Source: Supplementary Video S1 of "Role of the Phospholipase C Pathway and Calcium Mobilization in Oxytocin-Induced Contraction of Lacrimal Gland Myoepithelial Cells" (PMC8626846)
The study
The authors study myoepithelial cells of the mouse lacrimal (tear) gland and test whether and how they respond to the hormone oxytocin, using tear measurements, cultured cells and calcium imaging.

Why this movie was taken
It is part of the basic description of the reporter mouse from which the cells were isolated. The exposed exorbital lacrimal gland of an anaesthetised αSMA-GFP mouse (C57BL/6 background) was filmed by intravital multiphoton microscopy with a 20x water-immersion objective; movies were made from image stacks in Imaris. Green is GFP driven by the α-smooth muscle actin promoter; it is used to mark myoepithelial cells, but other cells that make this actin, such as pericytes, can also carry it. No second colour is visible in the frames supplied, and no drug treatment is mentioned for this movie. Single panel; the printed clock runs from 0 to 53 min. A colour bar labelled Time is not explained. Scale bar 50 µm.

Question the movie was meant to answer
Where are GFP-expressing cells in the living gland, and how are they shaped and arranged?

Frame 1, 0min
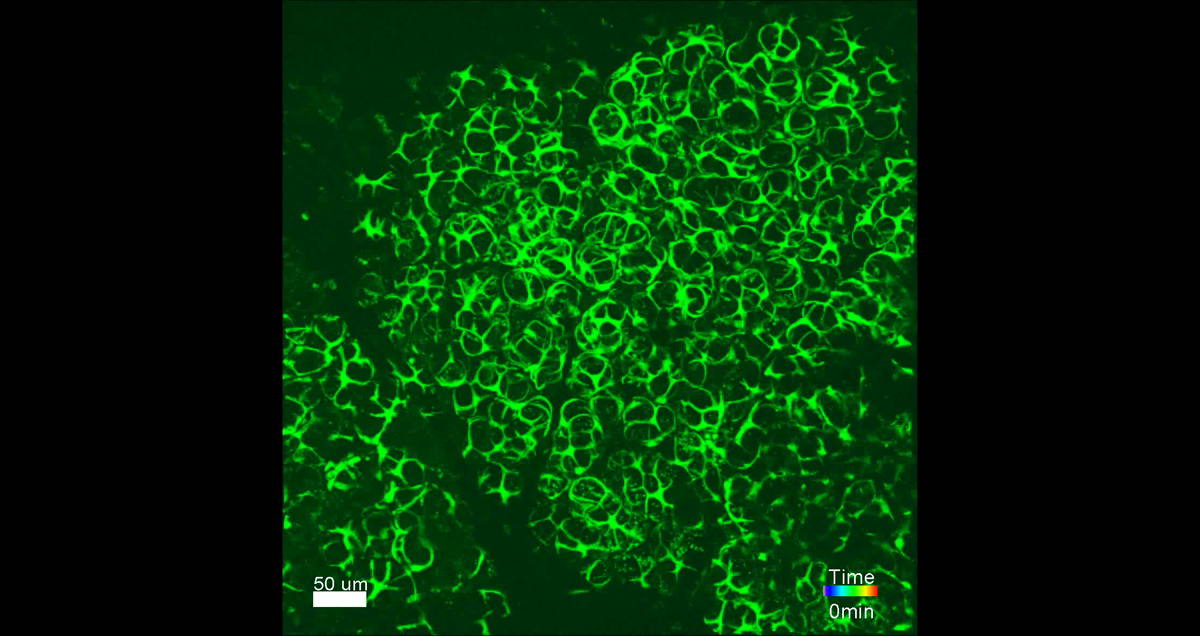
The myoepithelial cells of this living lacrimal gland form contractile baskets around its acini, the clusters of secretory cells that make tear fluid. From other work, these cells form a network between the secretory epithelium and the basement membrane [PMC6028591]; when their α-smooth muscle actin and myosin shorten, they are thought to squeeze the acinus and help push fluid into the ducts. Here GFP reports activity of the αSMA promoter and so reveals cell shape; it does not measure calcium or force.

At the start, the baskets look intact and densely packed. Star-shaped cells send tapering processes across the faces of acini, and processes also curve into rings around unlabelled interiors, presumably secretory cells, roughly 30–50 µm across. Several baskets show spokes and rim together, so the view probably combines several depths of the stack and the stars and rings are parts of the same curved cells. Neighbouring processes meet or overlap, leaving wide windows of epithelium uncovered. Dark gaps between groups of acini are probably connective tissue between lobules, or tissue outside the imaged depth. Some label could belong to pericytes, but no obvious vessel-like tubes stand out.

No drug is mentioned, so the movie probes resting architecture and whether it holds over 53 minutes. A single frame cannot show whether these cells are contracted or relaxed.

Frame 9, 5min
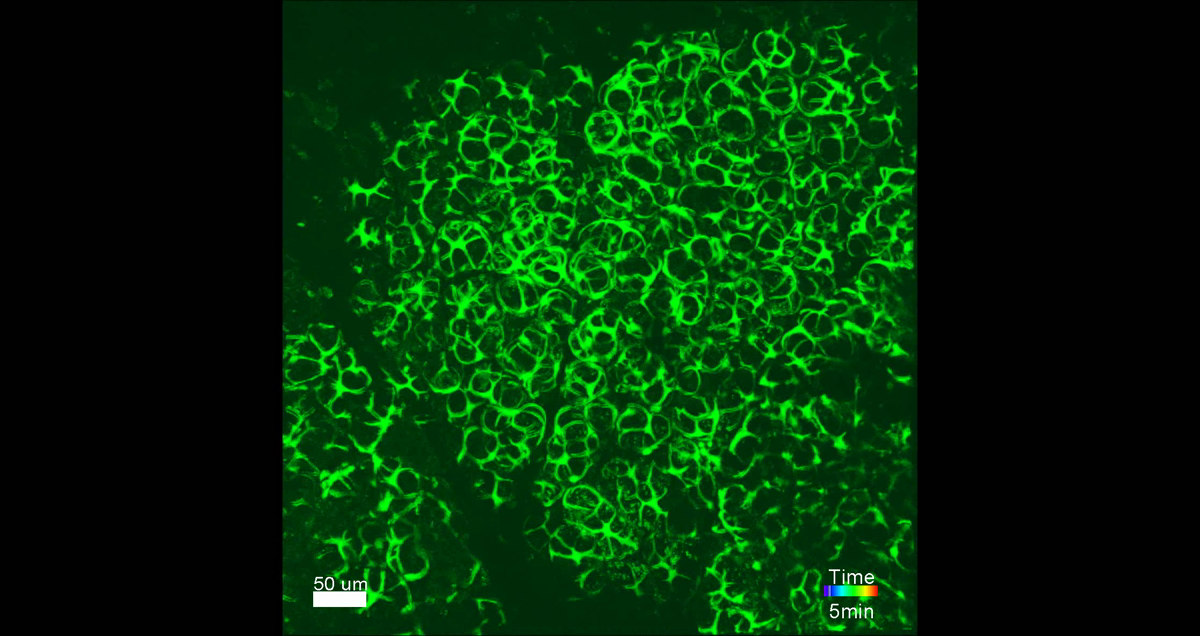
The myoepithelial baskets hold their shape over these five minutes, with no sign of coordinated squeezing. The same acini can be followed throughout, and their rings neither narrow together nor change size consistently. The whole tissue instead creeps about 9 µm in one steady direction, with cells across the lobule moving by nearly the same amount. A slow settling of the exposed gland would do this; breathing alone would carry the tissue back again, and contracting cells would draw in around their own acini.

Some baskets do look different. At the lobule's upper edge, a star-shaped cell now has a curved outline beside it, and processes crossing a few other acini become clearer or fainter. Most likely the tissue also shifted slightly in depth, bringing a little more or less of each curved cell into the imaged stack. New processes are a less likely explanation, because neighbouring cells kept their branching pattern.

Without a stimulus, this stability suggests a quiet resting state, though small or brief contractions could be hidden by the motion.

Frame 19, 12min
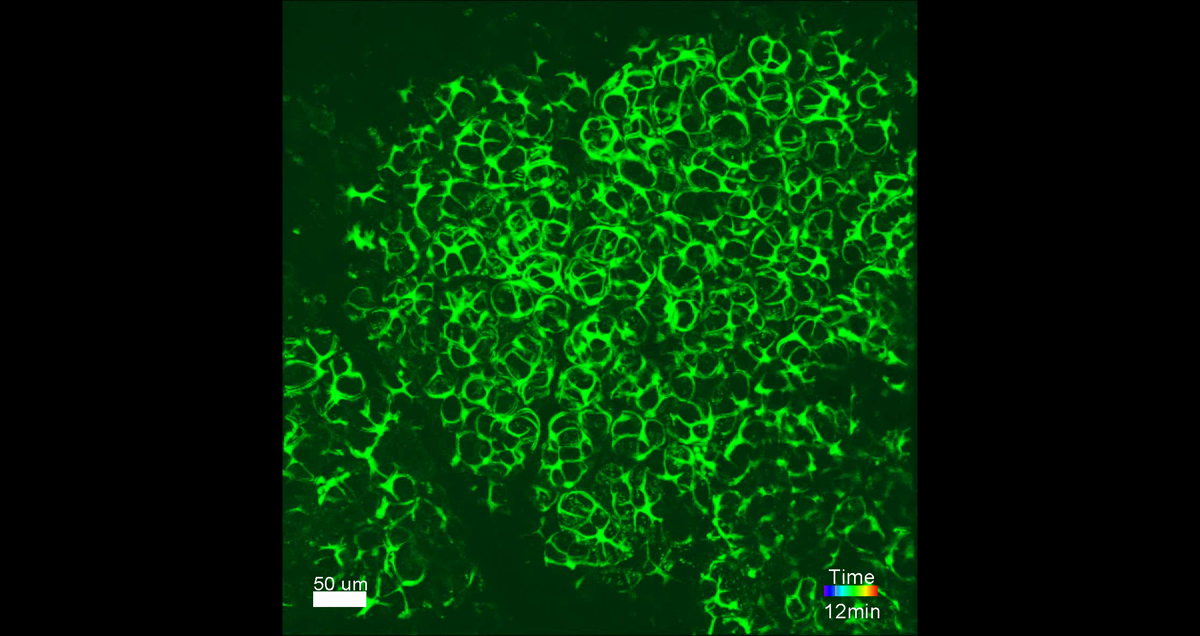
The myoepithelial baskets stay at rest through this interval, with no acinus visibly tightening and no cell visibly rebuilding its processes. The spoked basket near the lobule's upper edge keeps its roughly 38 µm diameter and the same three-way branch, and the many-armed star cell on the other side of the lobule keeps its arms. Baskets across the field move on together by about 7 µm in the same direction as before, only slightly faster toward the end, as expected if the gland is settling slowly.

The two ends of the lobule change in opposite ways. A small star-shaped cell comes into view beyond its upper edge, while the outermost cells below its lower tip begin to fade. Growth at one end and loss at the other within minutes is unlikely; a slight tilt of the tissue, lifting one margin into the imaged depth and carrying the other out of it, would explain both.

The lasting shape of the baskets fits steady anchorage to epithelium and basement membrane, but resting tension remains unmeasured.

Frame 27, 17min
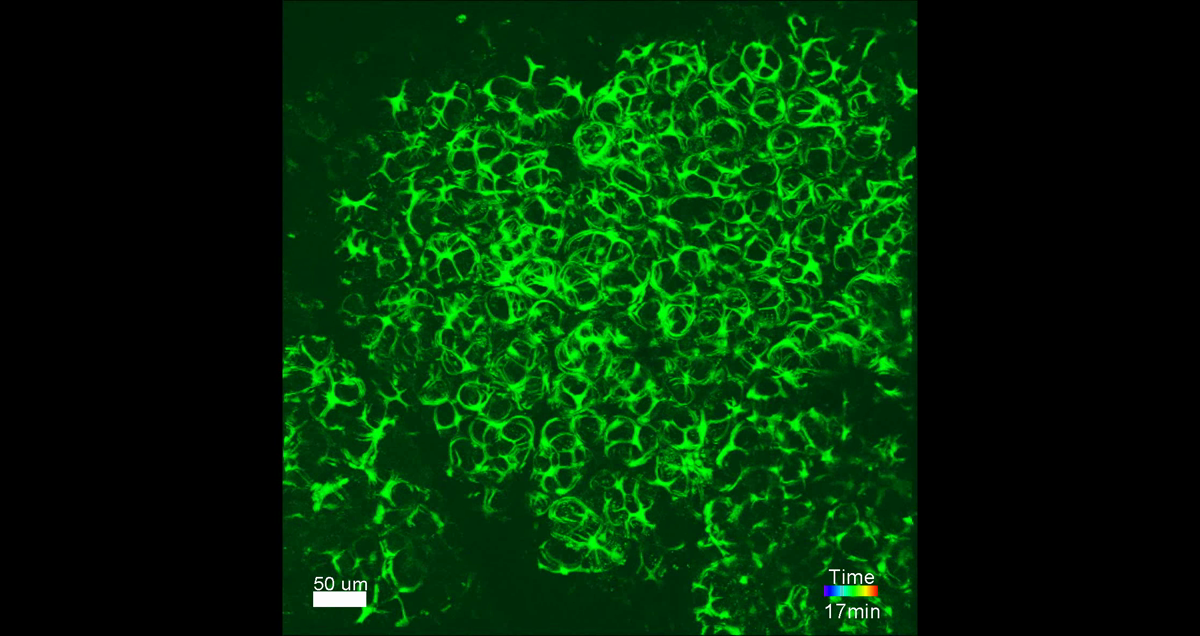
The myoepithelial baskets keep their architecture through a period of stronger tissue movement, and still show no coordinated contraction. The three-branched basket near the lobule's upper edge stays about 38 µm across, and the many-armed star cell on the other side keeps its arms and rim, although both end up displaced by roughly 8–10 µm. Cells across the lobule shift in much the same direction, mostly late in the interval, so the gland is probably being carried by breathing, settling or slow drift.

Many acini now seem to be wrapped by two or three parallel processes. Because the doubling varies between frames and affects whole neighbourhoods, it is most likely the same process caught at several positions as the tissue moved during a stack, not new arms or bundles. Extra star cells and a hooked process at the lobule's margins probably entered the imaged depth.

The baskets evidently ride with their acini as a unit, as expected of cells anchored to epithelium and basement membrane. Small twitches could still be hidden by this motion.

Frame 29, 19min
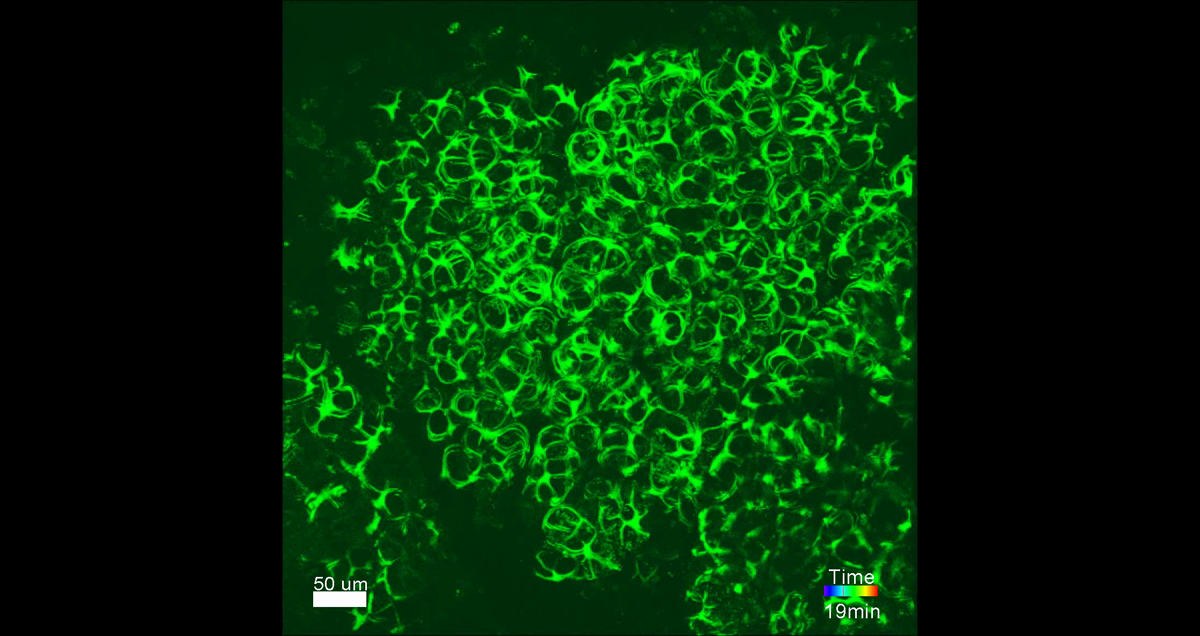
The myoepithelial cells remain in their resting arrangement, and the lobule as a whole does the moving. In only about 80 seconds, baskets across the field shift roughly 9 µm in nearly the same direction, faster in the second half. The three-branched basket keeps its diameter near 38 µm, although its branches are now less distinct, and the many-armed star cell still spans its roughly 50 µm acinus. A shared contraction should instead have narrowed the rings around their own centres, so the force more likely comes from outside the baskets, as the exposed gland slips or settles.

Doubled processes are now at their most widespread. The copies lie about 5 µm apart along the direction in which the gland travels, which supports motion within a stack rather than new arms. The oval basket in the upper middle looks narrower inside, but its length is unchanged and parallel lines run along its wall, so a motion copy explains this better than a squeeze. At the lobule's lower tip, a small branched cell dims, probably because it was carried to a different depth. The blurring leaves small, single-cell contractions untested.

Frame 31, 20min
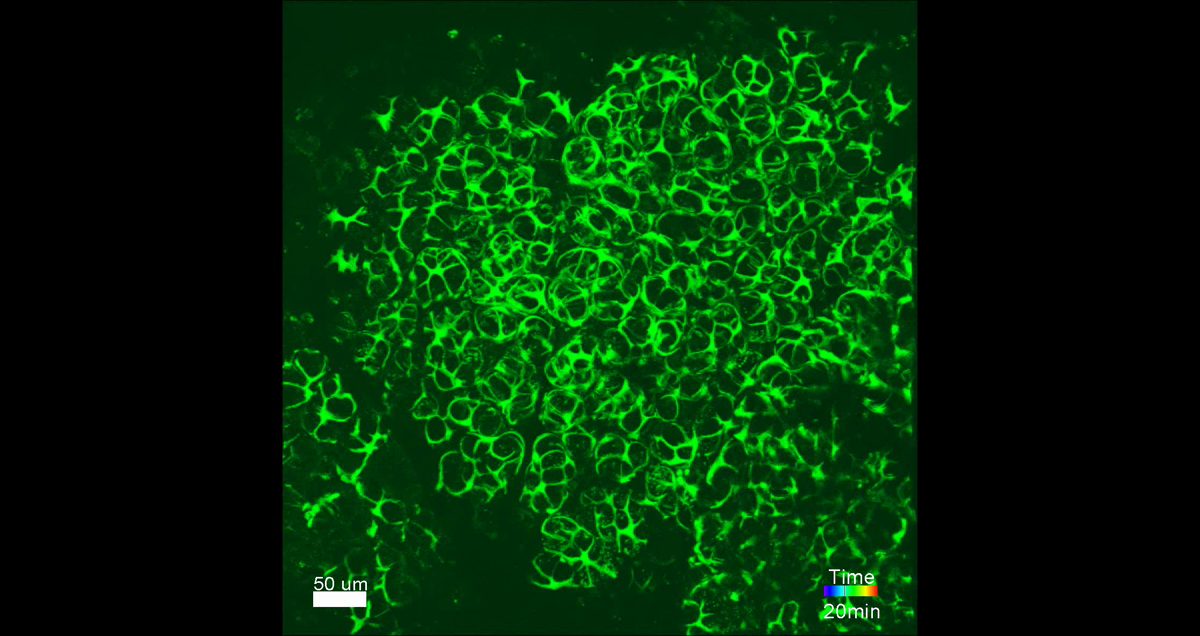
The myoepithelial baskets come out of the fast shift with their resting architecture unchanged. Cells across the lobule are carried about 9 µm further (7–11 µm depending on place) in nearly the same direction, with the fastest step just after 19 minutes and slower movement after it, and the doubled processes then mostly resolve into single, tapering arms. The three-branched basket regains its clear spokes at about 36–38 µm across, and the many-armed star cell again shows distinct arms over its roughly 50 µm acinus. A solitary star cell outside the lobule loses its comb-like fringe.

Such widespread loss of parallel arms within a minute supports the earlier view that they were motion copies; myoepithelial cells probably could not retract so many arms in step. A few acini near the lobule's centre still carry several crossing arcs, which could be real overlap between neighbouring cells or different depths seen together.

With the outlines sharper, the absence of shared narrowing is better supported: the gland moved, and its acini were apparently not squeezed in any lasting way. Brief twitches during the blurred minutes remain possible.

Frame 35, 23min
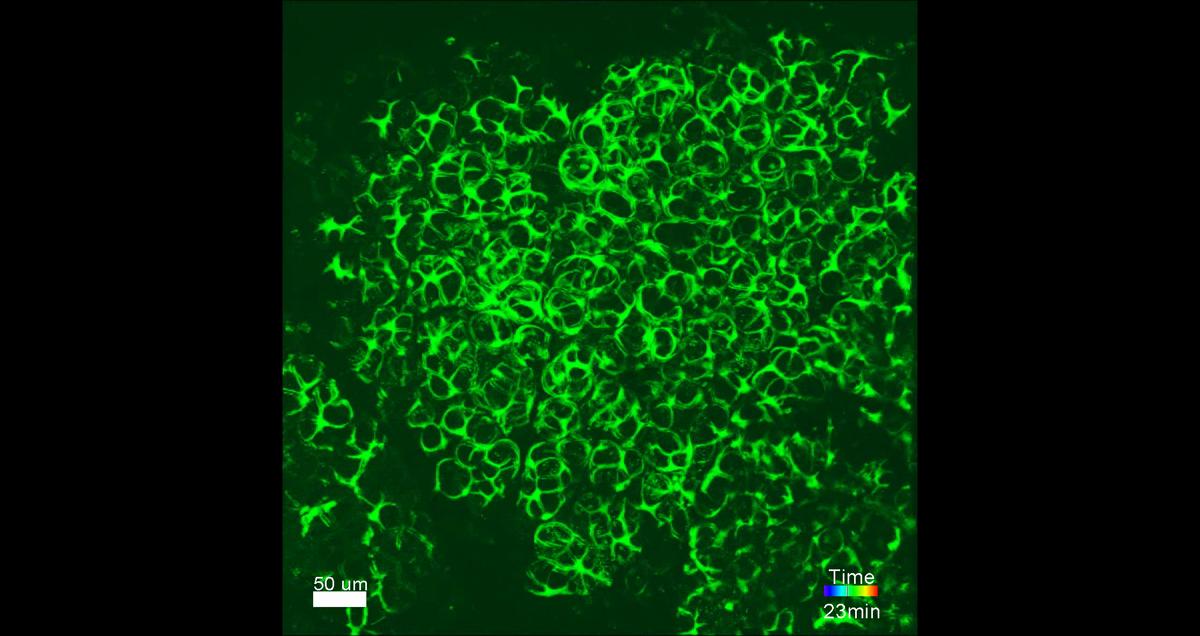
The myoepithelial baskets stay at rest while the gland drifts at about half its earlier speed, carrying cells across the lobule 7–10 µm in nearly the same direction over three minutes. The three-branched basket remains about 37 µm across with its spokes intact, and the many-armed star cell keeps its radiating arms, so neither acinus has been squeezed measurably.

An oval basket in the upper middle again shows a clean, open ring. Its inner width returns to about 17–18 µm, the value it had before the fast shift, so the narrow look in between was more likely a motion copy along its wall than a squeeze followed by relaxation; neighbouring baskets did not open with it. A small star cell and a long-armed cell become clear beyond the lobule's upper margin. These cells appear with their arms already formed, which argues against process growth and for a change in depth. Some rims are doubled again, probably by motion.

The myoepithelial network thus keeps its shape while its surroundings move, although its tension remains unknown.

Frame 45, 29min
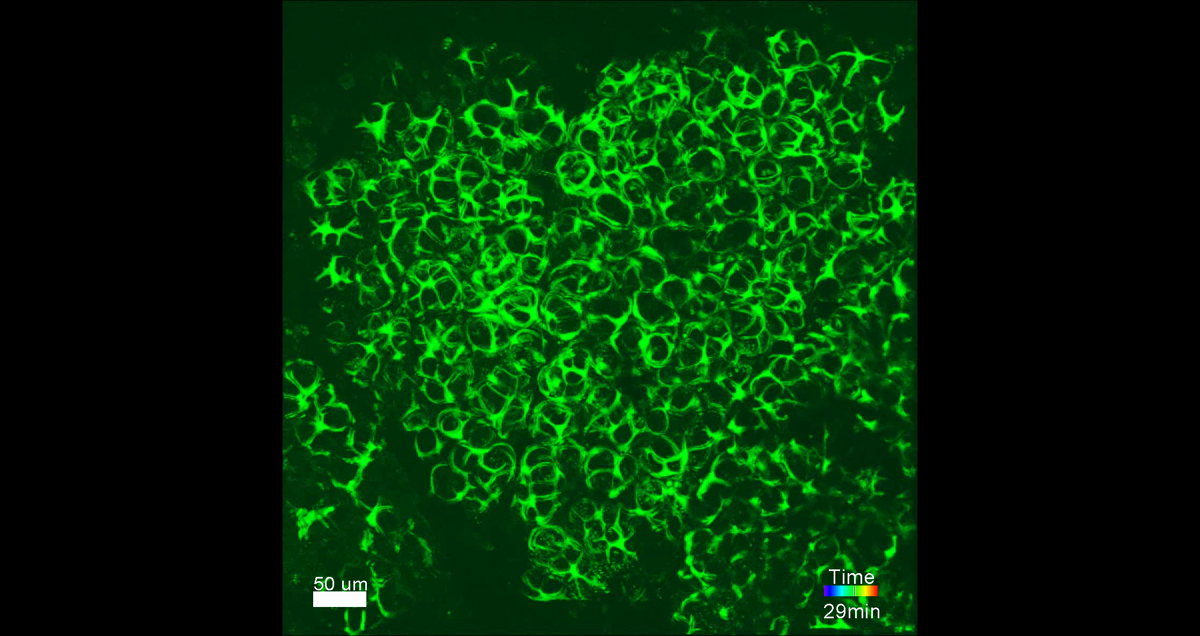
The myoepithelial baskets remain at rest for another six minutes, and the main event is that more of the network comes into view at the lobule's edge. On the side margin, above a solitary star cell, a basket with several crossing arms becomes clear by 26 minutes, dims by 28 and is clear again at 29. Growing, losing and regrowing a whole basket in a few minutes is implausible, so this part of the lobule probably hovers at the limit of the imaged depth. The star cells below it also show more of their arms.

The three-branched basket stays near 37 µm and the many-armed star cell keeps its span, while the lobule shifts about 6 µm in the same direction, more than half of it in the first minute and a half; then the gland is almost still. One central basket now has a thicker, more angular inner outline, which could suggest local tightening, but its outer diameter stays near 36 µm, so a changed view in depth or a motion copy is more likely.

Doubled processes clear and then return, again fitting motion rather than remodelling.

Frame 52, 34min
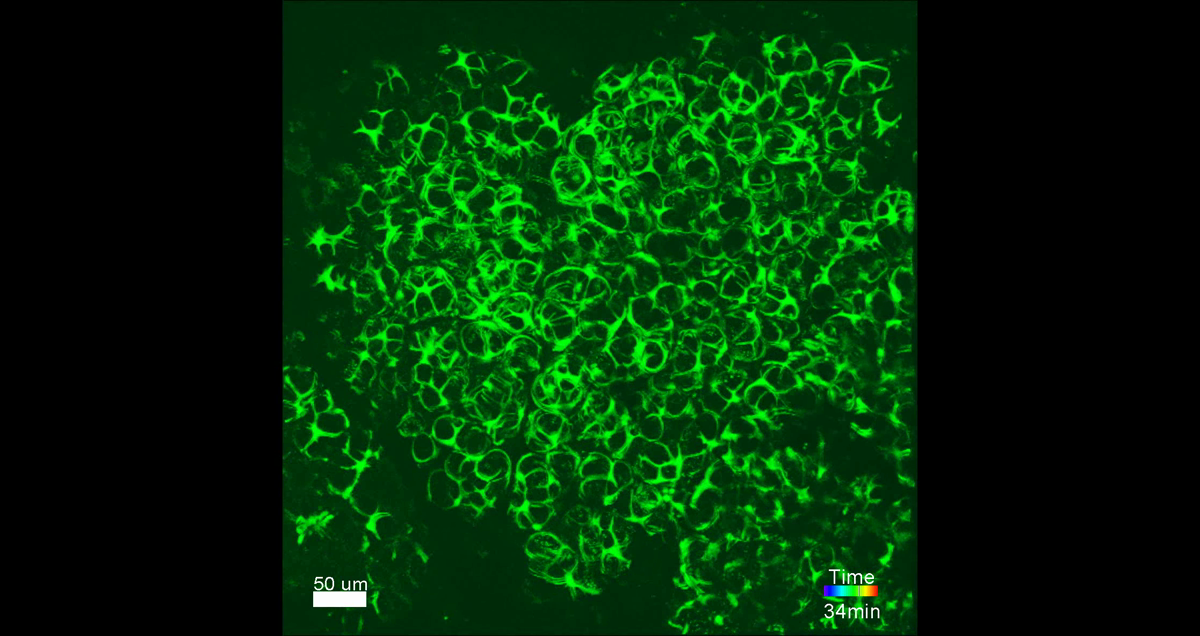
The myoepithelial network still looks at rest, while the gland moves the baskets sideways and apparently in depth. The three-branched basket and the many-armed star cell shift about 7–8 µm in a similar direction, yet they remain roughly 37 and 48 µm across. The star cell's arms double around 33 minutes and are single again by 34, too fast and too widespread among its neighbours to suggest remodelling.

The side-margin basket is lost by 30 minutes, returns faintly and is gone again, so this part of the lobule keeps crossing the limit of the imaged depth. The star cells already in view beyond the upper margin stay there, and a faint branched neighbour becomes clearer. Meanwhile, labelled cells at the lobule's lower tip and in the next lobule beside it fade strongly. Loss along the lower edge while the upper edge holds suggests that the tissue tilted, rather than that the αSMA promoter switched off.

The central basket with the thick inner outline now looks thinner and more open, without shrinking, which weakens the idea that it was tightening.

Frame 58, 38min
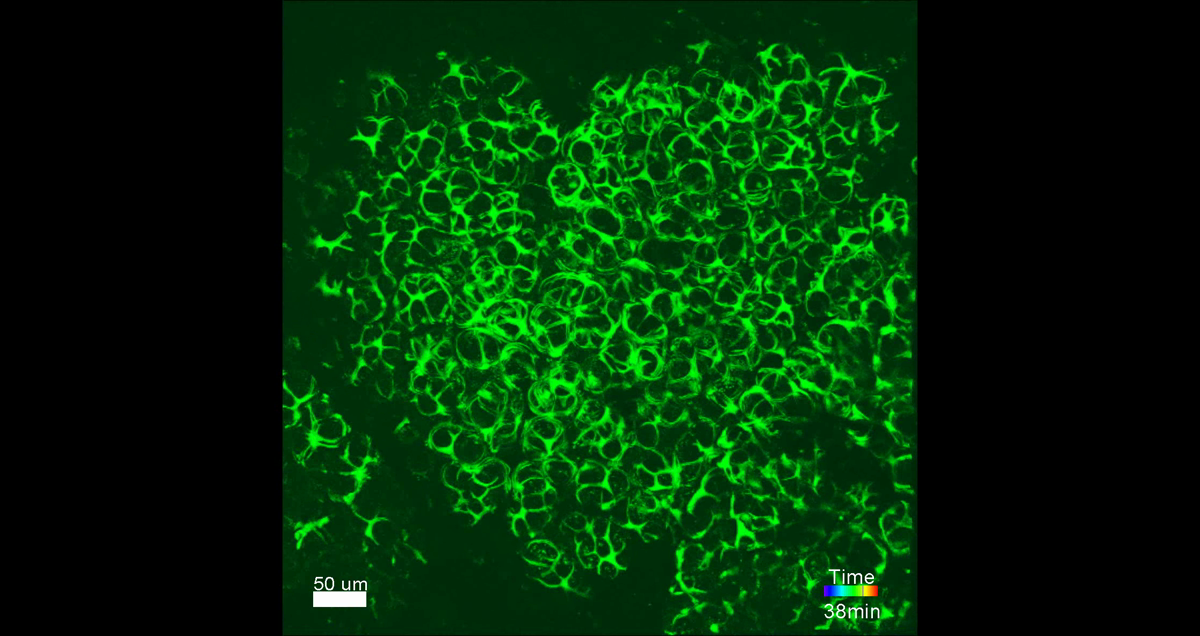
The myoepithelial baskets remain at rest, carried sideways by roughly 6–10 µm while each keeps its own size. The three-branched basket stays near 36 µm, the many-armed star cell still spans about 48 µm, and the oval basket in the upper middle is neither narrower nor rounder. A squeeze of the acini should have altered at least some of these shapes.

The lower edge of the tissue now changes unevenly. At the lobule's lower tip, the outermost star cell thins and its lower arms almost vanish, and cells in the neighbouring lobule keep fading. Across the dark gap on the other side of the tip, a star cell with long arms brightens from about 35 minutes; a fainter version of it was visible at 20 minutes and had dimmed by 29. Its return fits tissue moving in depth better than a cell switching on its reporter, while the continued loss at the tip suggests that the tilt there has not reversed. A solitary side-margin cell resolves from a dense cluster into a few arms, probably for the same reason.

Some central rims are doubled again, again best explained by motion. Resting tension and brief twitches remain untested.

